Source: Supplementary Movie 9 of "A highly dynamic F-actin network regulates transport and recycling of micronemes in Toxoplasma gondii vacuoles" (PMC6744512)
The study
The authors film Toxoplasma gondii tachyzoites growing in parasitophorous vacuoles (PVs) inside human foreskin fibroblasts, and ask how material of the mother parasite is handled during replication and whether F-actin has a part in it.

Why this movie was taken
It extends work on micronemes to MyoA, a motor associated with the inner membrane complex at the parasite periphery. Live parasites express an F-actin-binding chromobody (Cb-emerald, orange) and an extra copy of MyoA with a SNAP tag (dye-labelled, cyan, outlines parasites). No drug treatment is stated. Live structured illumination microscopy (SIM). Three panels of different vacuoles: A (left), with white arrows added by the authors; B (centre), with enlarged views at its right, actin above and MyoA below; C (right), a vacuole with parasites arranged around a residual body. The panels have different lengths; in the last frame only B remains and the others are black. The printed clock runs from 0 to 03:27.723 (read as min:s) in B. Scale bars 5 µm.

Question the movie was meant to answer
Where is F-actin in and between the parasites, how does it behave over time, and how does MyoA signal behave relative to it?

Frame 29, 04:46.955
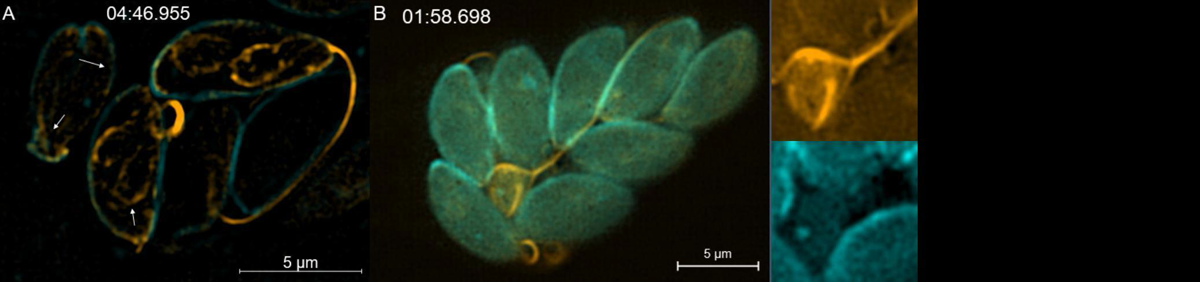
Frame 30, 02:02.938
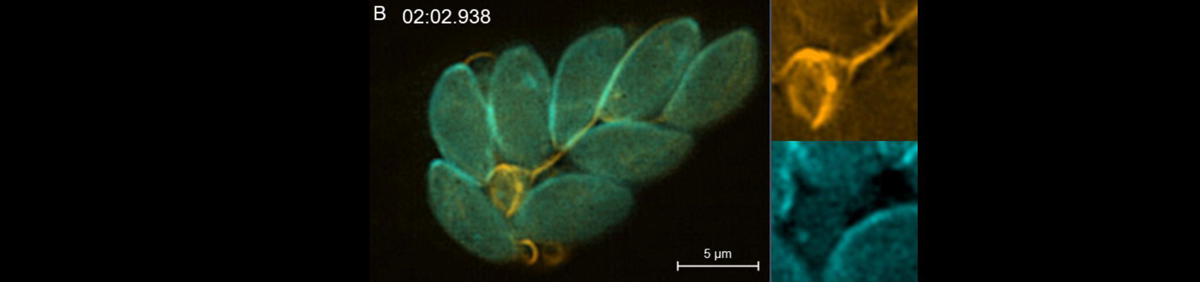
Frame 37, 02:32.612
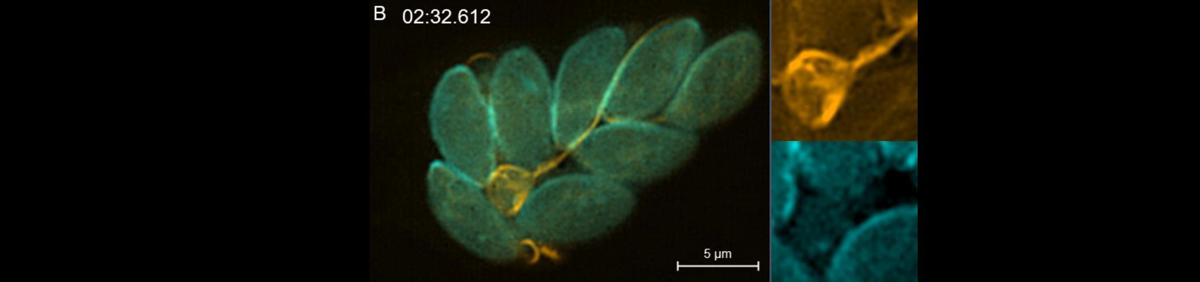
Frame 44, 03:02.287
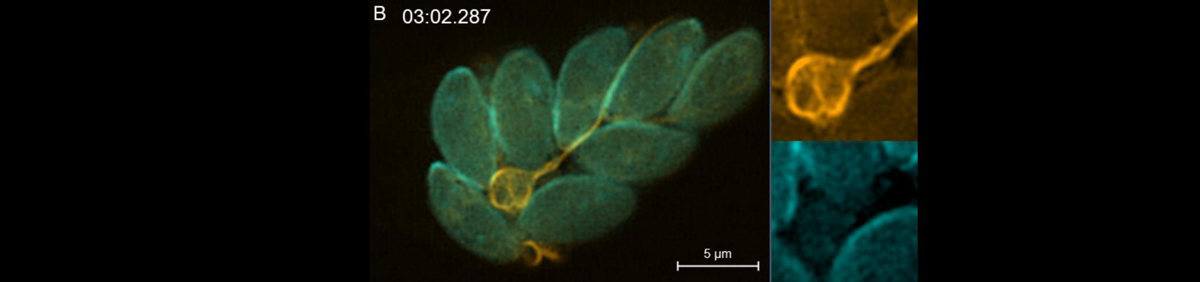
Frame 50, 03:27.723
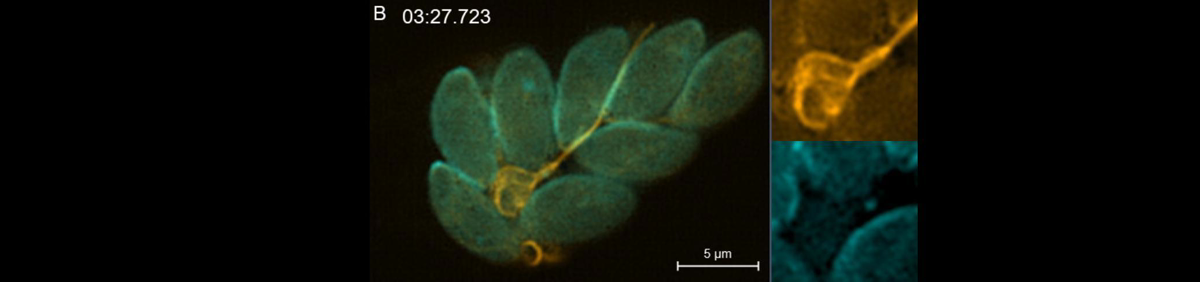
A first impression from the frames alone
A MyoA spot travels toward the residual body alongside the F-actin cable, then pauses on it. A discrete MyoA spot moves about 1.3 µm toward the residual body in about 25 s, roughly 50-60 nm/s, staying within about 0.2 µm of the cable, then brightens and pauses. MyoA is known as a gliding motor anchored at the IMC, so a MyoA-bearing particle outside any parasite outline, moving along an inter-parasite cable, is not predicted by that role. Inference: MyoA-bearing membrane or IMC material is exchanged between siblings and the residual body. The driver could be MyoA itself, another myosin, or a cable that slides.

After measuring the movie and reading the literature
Motor-protein spot travels along actin cable between parasites
In one living vacuole of Toxoplasma, a small spot carrying the motor protein MyoA leaves the rear edge of one parasite and travels beside an actin cable to the shared residual body, a single event that the authors themselves picture and plot in their Figure 5c,d.

What this movie cannot test comes first: there is one event, one optical plane, no second membrane marker, no motor mutant and no actin drug on this vacuole. The cause of the movement is therefore untested.

Toxoplasma siblings in one vacuole stay joined at their rear ends through a residual body, and F-actin cables run through these links. The first reader saw a MyoA spot travel beside a cable toward the residual body. That is correct, for one event in one of the three vacuoles of this movie. The spot moves about 1.3 µm in 25 s at 42-47 nm/s, then stops while brightening. All six steps go toward the residual body, with an MSD exponent of 1.87, though the run was picked after being seen. It scores above all 60 frame-shuffled controls, and drift is about 20 nm. It stays within about 0.2 µm of the cable axis.

Over the whole movie, a bright MyoA patch on the sibling's basal edge shifts forward, back and forward again before the final run. One continuous particle is likely, but the signal is faint at frames 40-42. Patch dimming at departure is weak evidence: about 17% after normalising, following earlier fading, and absent in the larger panel.

The event was not seen again. Panels A and C show no such run in the frames viewed. In Movie 10, spots in the residual-body gap shift about half a micrometre in control, barely move in jasplakinolide, and cannot be resolved in a blurred cytochalasin vacuole.

The driver is open. The raw cable pattern is nearly still (5 nm/s) where the same method gives 42 nm/s for the spot, but a weak 24 nm/s component appears when static features are removed, and the paper's own actin flow in another residual body reaches 0.051 µm/s. Carriage by flowing actin is thus as plausible as a walking motor.

The source paper settles novelty. Fig. 5c shows this vacuole with arrows on this spot at 3.02, 3.10 and 3.19, and Fig. 5d is its kymograph, with a similar zigzag and a late run listed at 0.038 µm/s. The text reads it as recycling of maternal IMC material and leaves the transport mechanism open. The nearest earlier paper I opened, PMC5375643, had shown vesicles with the IMC protein GAPM1a moving along these filaments in an actin-dependent way. Maternal IMC recycling was reported in 2014.

So the observation is right and already plotted. The reader's interpretation is partly supported: movement from sibling to residual body is seen once; exchange, membrane identity and motor are not shown. My controls add rigour, not a new finding.

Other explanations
1. The spot is carried by moving actin rather than walking (about 40%; a mechanism within the best explanation). For: actin flow in another vacuole's residual body is 0.007-0.051 µm/s in Fig. 7b, which spans the spot's 42-47 nm/s; with static features removed the cable lag is 24 nm/s at weak correlation 0.42; MIC2 vesicles and actin flow together. Against: the raw cable pattern gives 5 nm/s where the same method gives 42 for the spot. Fine filaments would be missed.
2. Diffusion in a cytoplasmic bridge (about 8%). For: siblings share cytoplasm through the residual body; the second spot wanders. Against: 6 of 6 forward steps and MSD exponent 1.87, though the run was picked post hoc.
3. Spot in a sibling above or below the plane (about 5%). Against: it crosses the dark gap and ends on the cable. No z data; brightness changes suggest axial motion.
4. Noise (under 2%): shuffle control and the same event printed by the authors.
5. Drift (under 1%): about 20 nm.
6. Two particles joined at frames 40-42 (about 15%): would remove the origin at the sibling's edge, not the 42-50 run.

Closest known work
PMC6744512 (source, opened): same event, vacuole, times and reading. Left as new: only my shuffle control and the cable-lag test. 
PMC5375643 (opened in passages): GAPM1a-YFP vesicles (IMC protein) move outside parasites along F-actin filaments, significantly abrogated by cytochalasin D; same phenomenon, other IMC cargo. 
PMC4134349 (opened in passages): maternal IMC protein GAP40 disappears from the residual body and is recycled into daughters; no actin cable or MyoA particle. 
PMC5477499 (opened in passages): MyoI lies in the residual body and ensures cell-cell communication; another possible motor, no MyoA spot. 
PMC6372287 (abstract only): FRM3 in the residual body maintains cell-cell communication.

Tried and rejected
Drift, repeated frames and noise rejected. My first idea that the start at the sibling's patch was unreported was dropped: the whole-movie kymograph resembles the authors' Fig. 5d line. A budding-off reading of the patch dimming was weakened: about 17% after normalising, on top of earlier fading, and no lasting fall in panel B. Matching the MyoA inset to panel B by its own template failed (r 0.53), so a shared crop of both insets is assumed. Cable sliding at the spot's speed was not found, but the test is weak against local flow. Movie 10 tracking is coarse: the control spot lies beside a bright border, and absence in the blurred CD vacuole is weak evidence. Panels A and C were checked by eye in nine frames each: A has a spot moving inside a parasite and C a nearly fixed spot near a parasite tip, neither a run to a residual body.

